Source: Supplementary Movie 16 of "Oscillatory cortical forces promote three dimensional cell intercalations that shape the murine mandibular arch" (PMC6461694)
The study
The authors image live, intact mouse embryos at about the 19-21 somite stage by light sheet microscopy, to study how cells in the mandibular part of the first branchial arch behave while it takes shape. They compare regions of the arch and test the roles of Wnt5a, YAP/TAZ and PIEZO1.

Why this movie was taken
It is one of the small-scale views (roughly 10-15 cells) of the mesenchyme, the bulk tissue under the epithelium. Nuclei carry H2B-GFP (green); cell membranes carry the mTmG reporter (red), apparently shown here as a rendered surface. It is a single 3D view inside a bounding box. A white ellipse and arrow mark an area in the first frame. The printed clock runs from 00:00:00 to 01:35:00 (h:min:s), 20 frames, so about 5 min apart. No readable scale is given. Its full legend was not available; the embryo is probably wild type and the region probably the middle of the arch.

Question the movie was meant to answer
In a small group of mesenchymal cells, do positions and neighbour relations change over time, and if so how?

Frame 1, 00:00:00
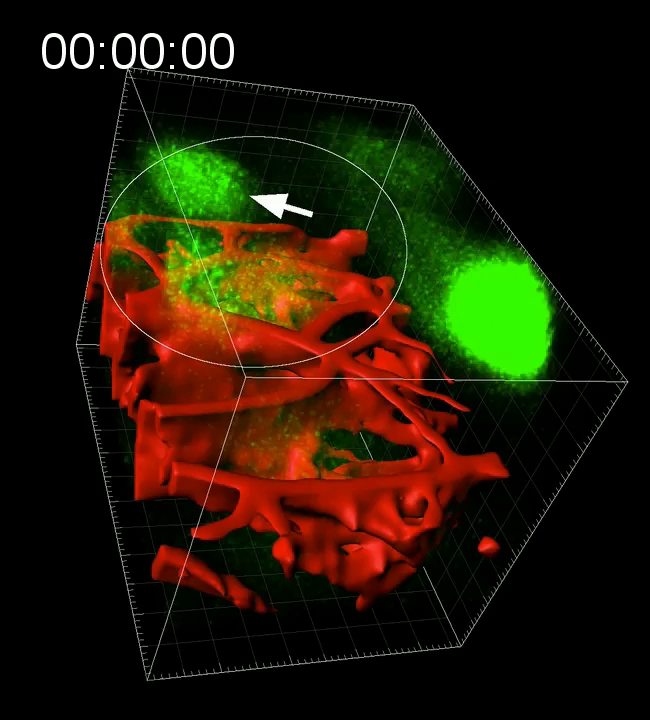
The mesenchyme of the mandibular arch is a packed, three-dimensional population of largely neural crest-derived cells with some mesoderm, lying under an epithelium. In other work, such cells touch neighbours through cortex and protrusions rather than a continuous belt of junctions, so they can change partners while the tissue stays cohesive. Actomyosin tension, adhesion and matrix set how easily they do so, and Wnt5a and PIEZO1-dependent calcium entry are candidates for orienting or driving it. If cells slip past one another in a biased direction, the arch could narrow or lengthen without relying on division alone; this movie asks whether neighbours in a small group actually exchange.

At the start, the mTmG membranes form a honeycomb of shared walls and struts enclosing cell-sized compartments, as expected of closely apposed cells. Its openings and free-ending struts are probably partly where weak membrane fell below the rendering threshold, so they cannot be read simply as extracellular gaps or filopodia. H2B-GFP marks an arrowed nucleus just outside the rendered walls. Two dimmer nuclei lie inside them, side by side and touching in this view, the nearer about one nuclear length from the arrowed one; these three give the starting neighbour relations. A far brighter nucleus lies apart; it is smooth and rounded, with no resolved chromosomes, so brightness alone does not show mitosis. One time point gives positions only, and no movement yet.

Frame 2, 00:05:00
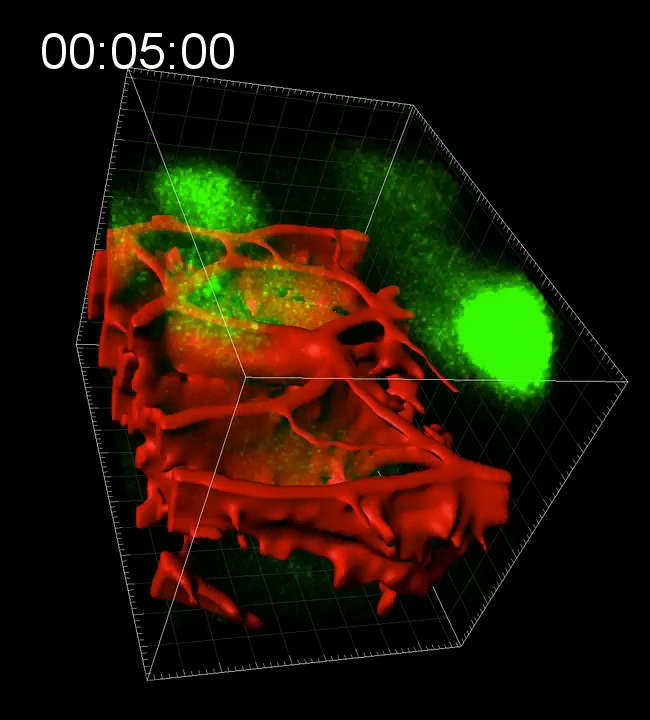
The mesenchymal cells shift slightly over these five minutes, but none has clearly changed neighbours. The arrowed H2B-GFP nucleus moves toward the membrane-bound group, and its near edge now meets the outermost wall. That could be the start of a cell moving in between others, but the very bright nucleus is displaced by a similar amount in much the same direction. The nearer of the two dimmer, enclosed nuclei moves the same way and slightly farther, so the arrowed nucleus has not closed on it, and the two dimmer nuclei still touch. A shared shift fits tissue flow or residual embryo drift better than one cell crawling on its own. The mTmG walls move less, so some relative motion is possible, though difference in depth could contribute.

The main walls still meet at recognisable junctions, so most contacts probably persist. A thin strand now crosses the lower compartment, a free-ending process beside it is lost and gaps partly fill. Protrusions and cortex can remodel this fast, but so can a rendered surface near threshold, so these changes need to persist before they count as new contacts.

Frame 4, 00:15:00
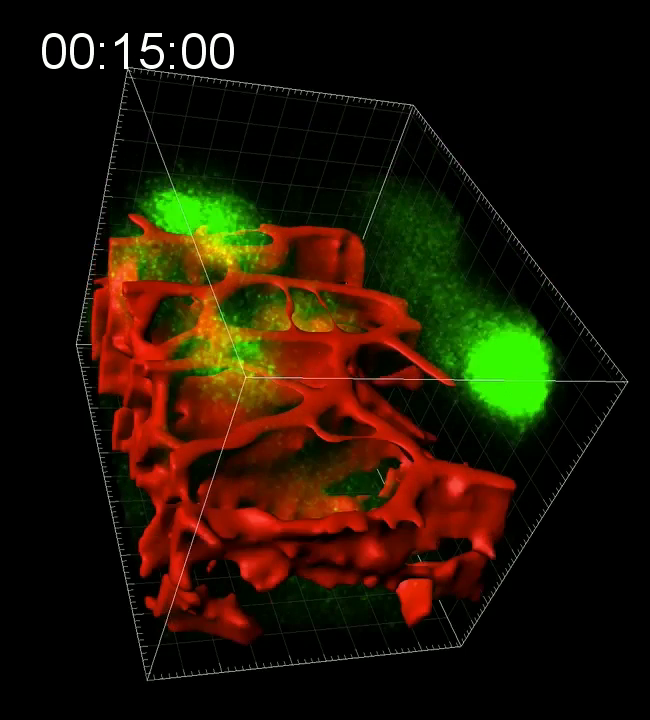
The mesenchymal group keeps shifting as a cohesive mass and its membranes are remodelling, while the nuclei begin to move relative to one another. The nearer dim H2B-GFP nucleus travels inward faster than the arrowed one, and the space between them widens from about one nuclear length at the start to about one and a half. The arrowed nuclear signal lengthens by about a third over these ten minutes and now has two parts: a compact, brighter part on the outer side and a dimmer part that crosses the outermost wall. The dimmer part continues the arrowed nucleus's earlier course and brightness, so it is probably that nucleus entering the widening space, with a second nucleus coming into view outside it. A stretched or dividing nucleus is also possible. The very bright nucleus moves the same way, so flow or drift still explains part of the displacement, and no neighbour exchange is established yet.

The thin strand crossing the lower compartment has persisted: it thickened and now bounds a small closed space, so it is probably real membrane, perhaps a shifting cell border. The free-ending process facing the bright nucleus also persists, as a protrusion would, or a partly rendered border. New thin struts above, and the break in the lowest wall, appear only now and may be threshold effects.

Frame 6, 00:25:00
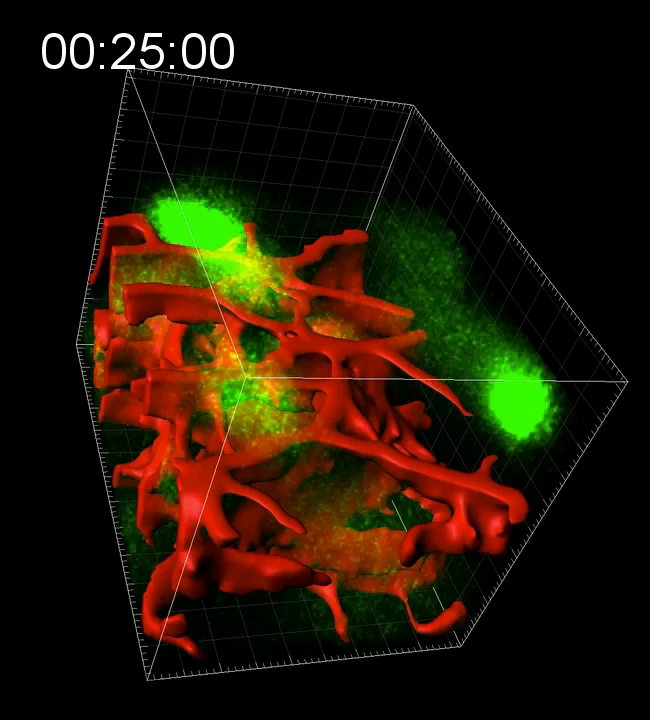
The mesenchymal contacts now show the first rearrangement that could be a neighbour exchange. At 15 min an unbroken mTmG wall bounded the compartment just inside the outermost wall. By 25 min its left part slants down to meet the next wall inward, while its right part connects up toward the outermost wall. Membranes parting and rejoining like this would fit a cell wedging in, probably through cortical tension and local adhesion turnover. The H2B-GFP nuclei support that. The nuclear signal at the outermost wall is now a two-lobed body nearly twice the arrowed nucleus's starting length: its brighter lobe stays outside, and its dimmer lobe, probably the arrowed nucleus, pushes inward across the wall. The two dimmer nuclei that touched at the start are parting ahead of it, one moving inward and the other sideways until only a sliver shows. The lobes differ in brightness and no condensed plate is seen, so two nuclei fit better than a division, which is not excluded at this interval. This wall pattern appears only at 25 min, so it must persist.

The nuclei move by different amounts and in different directions, so uniform drift cannot explain everything. The free-ending process beside the very bright nucleus persists and lengthens, favouring a real protrusion or border. The small space below closes by 20 min, but the later breaks in the lowest wall may be thresholding.

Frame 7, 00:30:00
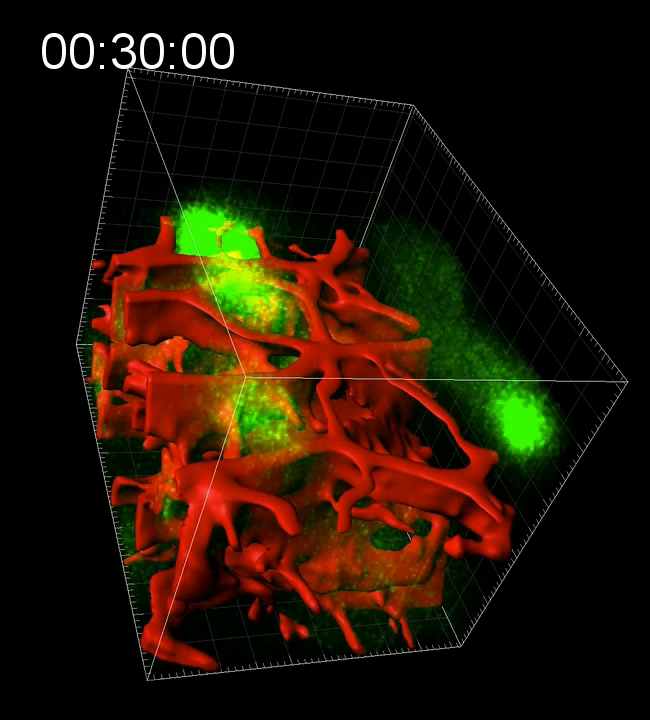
The mesenchymal contacts keep the rearrangement seen at 25 min, which strengthens the case for a neighbour exchange without proving it. The mTmG wall inside the outermost one still slants inward to join the next wall, while its other part stays linked to the outermost wall. A curved strut now ties the outermost wall to the inner junction, so the space between them looks like a cell-sized compartment opening. The inner H2B-GFP lobe, probably the arrowed nucleus, moves farther into this compartment and brightens, and the outermost wall now cuts cleanly between it and the outer lobe, so these look like two nuclei in two cells. The nearer dim nucleus lies across the next wall inward, so the inner nucleus now sits between two nuclei that were not separated by it before. A recent division would also leave two nuclei with a membrane between them, but both are already about full size. The thin membrane across the outer nucleus is new and needs to persist.

The long process beside the very bright nucleus now meets a short stub on the wall below, closing a gap. This could be a protrusion making contact, or a continuous border whose weak segment has become renderable. The outer and very bright nuclei also shift in different directions, which argues against simple drift alone. The lowest walls still change too erratically to interpret.

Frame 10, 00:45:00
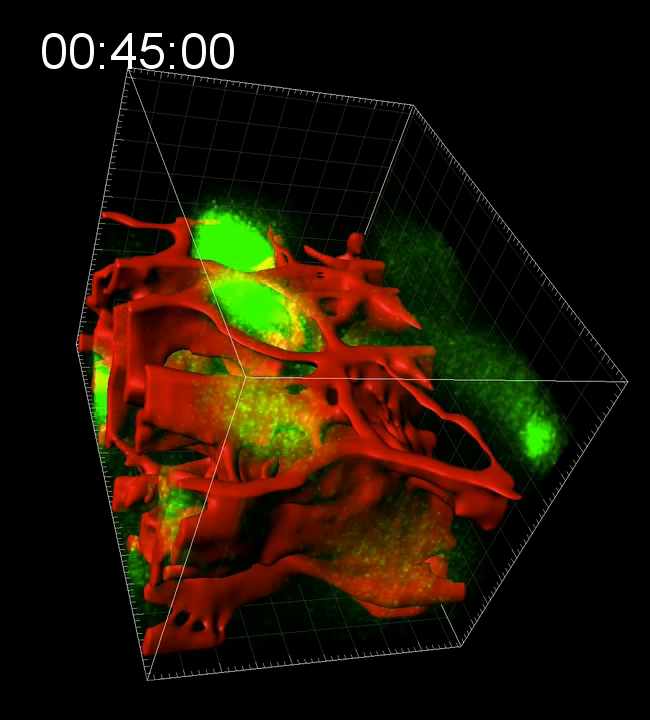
Two neighbouring mesenchymal cells now lie on either side of the outermost mTmG wall, and the inner one has come to occupy the compartment that began opening at 25-30 min. Over 15 minutes its H2B-GFP signal consolidates into an oval, about twice as long as wide, that fills this lens-shaped, membrane-bound space, while the brighter outer nucleus stays outside. By continuity of path the inner nucleus is probably the one arrowed at the start. The nearer dim nucleus of the start cannot be it, because that nucleus lies farther inward, across the next wall, and hardly moves in this interval. The arrowed cell has therefore probably inserted between walls as their contacts remodelled, separating two dim nuclei that had touched; thinning of the rendered membrane over it could exaggerate this. No condensed chromosomes are seen and both nuclei are full-sized, so a division producing the pair is unlikely, though five-minute sampling cannot exclude one.

The outer, inner and very bright nuclei shift broadly together, and another bright nucleus enters at the opposite edge of the volume, so tissue flow or drift persists. The process beside the very bright nucleus detaches and rejoins, weakening the case for a new contact. The lower struts become sheets, probably partly through thresholding.

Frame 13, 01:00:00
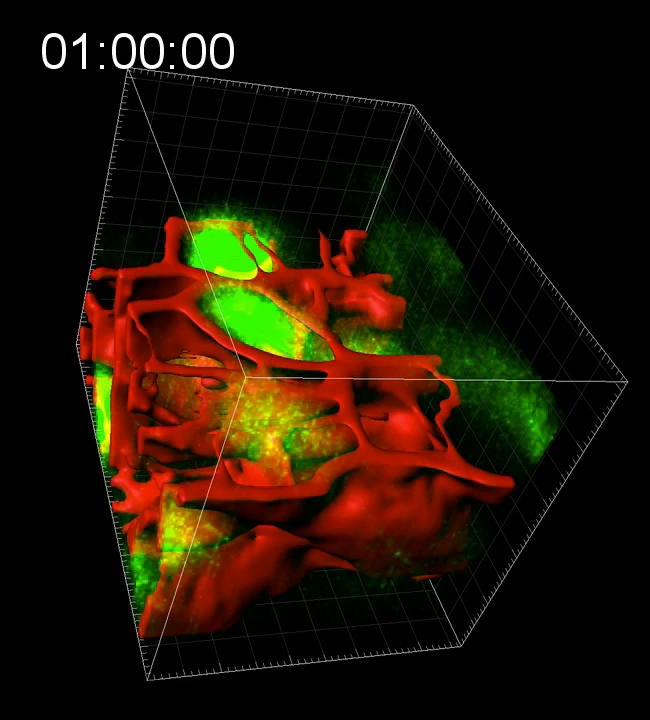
The inner mesenchymal cell now looks settled in its new place. Its H2B-GFP nucleus stays in the lens-shaped compartment throughout these 15 minutes, and the outer nucleus stays on the other side of the persistent outermost wall. The inner nucleus lengthens relative to its width, from about 2.0 to 2.4 times, and its mTmG walls sharpen, as expected if the cell conforms to a narrow space between neighbours. That supports insertion as a lasting change, though clearer rendering could still exaggerate it.

The outer cell's own border probably becomes visible too: a short spike beside its nucleus persists, then joins a frame around it by 60 min. The dim nucleus that began next to the arrowed one stays across the next wall inward and shifts by only about a tenth of a nuclear length, so the separation made earlier holds. Another nuclear signal appears deeper, between the lowest walls at the edge of the volume, and is brightest at 55 min; loss of the rendered wall over it could reveal it without movement.

The very bright nucleus fades at the edge of the volume and is probably leaving it rather than dying. The process beside it detaches and rejoins along a different path, so it still gives no reliable evidence of a new contact.

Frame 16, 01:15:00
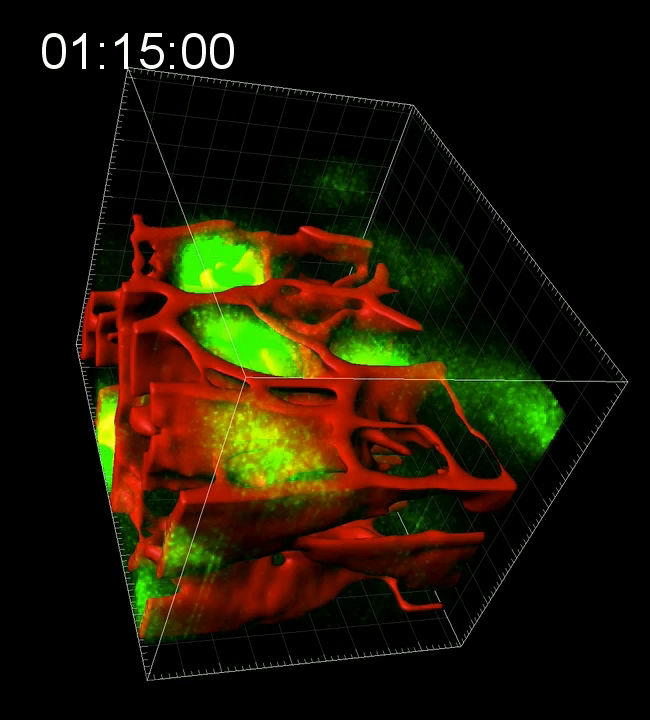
The inserted mesenchymal cell keeps its place, so for now the local arrangement looks more like a new stable packing than continuing exchange. Its H2B-GFP nucleus stays elongated in the lens-shaped compartment, and the outermost wall still separates it from the outer nucleus. The outer cell's mTmG border extends on both sides over the last five minutes as its nucleus shifts slightly. That could be the cell spreading, or more of its border becoming renderable.

A third nucleus brightens steadily beside the inner cell, across the membrane at its tapered end, and by 75 min lies lengthwise along the same lower wall. It barely moves as it brightens, and it lies where the second dim nucleus of the start was last seen moving sideways, so it is probably that displaced neighbour becoming exposed or rising toward the viewed face, rather than a newcomer. Thinning of the membrane over it could produce the same brightening.

The nucleus across the next wall inward drifts with the inner nucleus by a similar amount while struts in front of it merge into a sheet, so these two keep their relation. The wide gap between the lowest walls appears only at 75 min and needs to persist.

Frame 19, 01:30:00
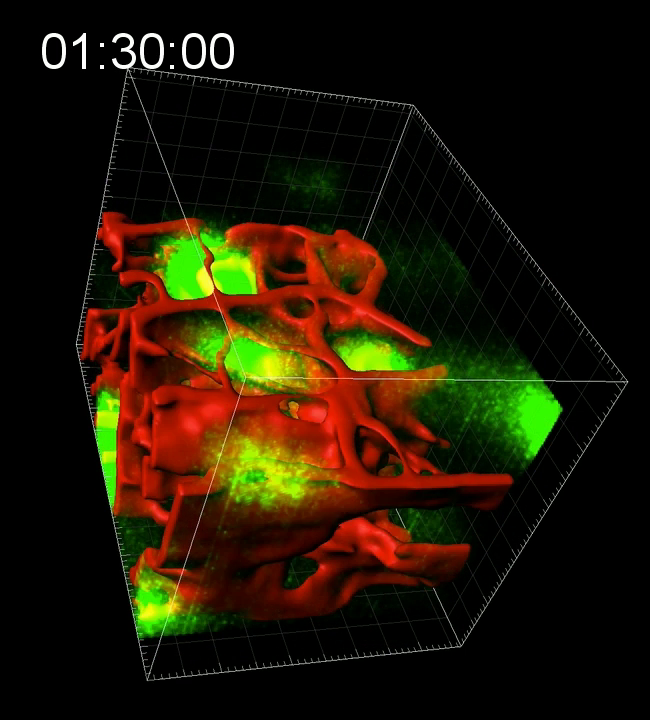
The inserted mesenchymal cell still keeps its place, 45 minutes after it first filled the lens-shaped compartment, so the new packing looks durable. Its H2B-GFP nucleus remains across the outermost wall from the outer one. The bright part of the inner nucleus appears to shrink toward the third neighbour, but a strand rendered across it divides its signal, and the whole nucleus hardly moves along the wall. The outer nucleus drifts slightly the other way, by about a sixth of a nuclear length in 15 minutes, so the two cells may be sliding a little along their shared contact without losing it.

The third nucleus holds its position while the mTmG border between it and the inner cell thickens steadily into a continuous wall. This fits two cells settling into a shared contact, or their membranes becoming better aligned for rendering. It also weakens the idea that the third cell is still moving in.

The strands crossing the inner and outer nuclei appear only at 90 min, so neither establishes a division or new border. The gap between the lowest walls partly fills and does not persist as a separation.

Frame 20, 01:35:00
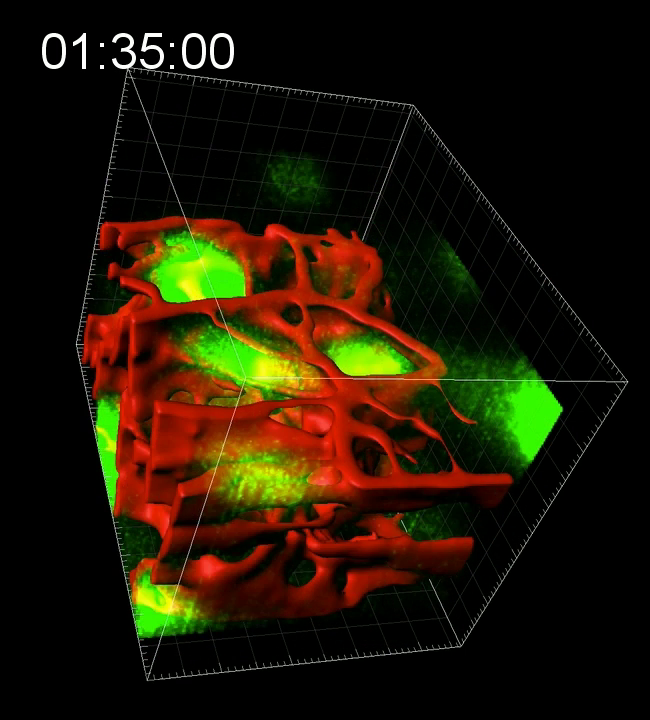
The mesenchymal cells end the movie in the packing they have held since about 45 min. The inner cell's H2B-GFP nucleus again extends unbroken along its lens-shaped compartment, now about 2.7 times as long as wide, with the outermost wall separating it from the outer nucleus and the thickened border separating it from the third. The outer nucleus has moved slightly farther along the wall while the inner one follows less, so slow sliding along this contact probably continues, but it does not break the contact. The strands across both nuclei are gone, so they were not lasting borders and do not show a division.

The third cell's mTmG border, open at its far end at 90 min, now closes around its nucleus, perhaps because a weak segment became renderable. The lower sheets open again around a nucleus that stays put, which is poor evidence of separation.

Overall, one probable insertion, most likely of the arrowed cell, parts two nuclei that had touched and is followed by about 50 minutes of stability within a drifting group. It suggests that neighbours can rearrange without a division being seen. The movie does not show the driving force or a tissue-wide direction.

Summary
Mesenchymal cells of the mandibular arch pack closely but, in other work, lack a continuous junctional belt, so they can remodel contacts while the tissue stays cohesive. At 0-15 min the group shifts together, by tissue flow or embryo drift, while the space between the arrowed nucleus and the nearer of two touching dim nuclei widens. From 15 min the H2B-GFP signal at the arrow has two lobes; the inner one, probably the arrowed nucleus, pushes across the outermost wall as the dim nuclei part ahead of it. At 25-30 min the mTmG wall inside the outermost one appears to part and rejoin, opening a compartment that the inner nucleus fills by 45 min. A brighter nucleus, first distinct at 15 min, lies outside it. From 45 to 95 min this packing holds. A third nucleus brightening beside them by 75 min is probably one of the two dim neighbours, displaced sideways and then exposed. No condensed chromosomes are seen; a division producing the two bright nuclei is unlikely but not excluded. Actomyosin tension and adhesion turnover probably drive the remodelling, but neither is measured here.

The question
Probably yes, once. Positions change throughout, and much of that movement is shared and may be flow or drift, but the nuclei also move relative to one another. Two dim nuclei that touch at the start end up apart, one across the next wall inward and the other probably to the side, with the inner nucleus and its walls between them; the frames at 60, 75 and 95 min show the arrangement lasting. The inserting cell is most likely the arrowed one, because its path leads into the inner nucleus, but the two lobes overlap at 15-25 min and the thresholded membrane surface hides or reveals nuclei. In other work on this arch, intercalations in its narrow middle are largely centripetal (PMC7327709); one probable event in one oblique view cannot give frequency, tissue-wide direction or cause. Raw membrane sections with every nucleus tracked in depth would settle it.

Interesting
1. The inner nucleus becomes narrower for its length, from about 2.0 times as long as wide at 45 min to 2.4 at 60 min and 2.7 at 95 min in this view. Neighbours may be squeezing it, or the cell may be polarising. Confidence is moderate, as membrane masks part of it later and rotation could contribute. Segment nuclei in raw volumes, then cut nearby contacts by laser or inhibit myosin.

2. Change seems episodic: one rearrangement, then about 50 minutes of stability with only slight sliding between the outer and inner nuclei. Adhesion might strengthen after exchange, as the thickening border with the third cell hints. Confidence is low with one event. Track many groups for longer with a cadherin reporter.

3. Thin processes reach toward the very bright nucleus, then detach and rejoin. They could be exploratory protrusions or incompletely rendered borders, and I cannot choose. Mosaic membrane labelling with faster imaging would show whether each belongs to one cell. That nucleus's signal also fades by 60 min and a bright signal, cut off by the volume edge, is there at 95 min, which suggests movement across the boundary rather than death; a larger volume would test this.

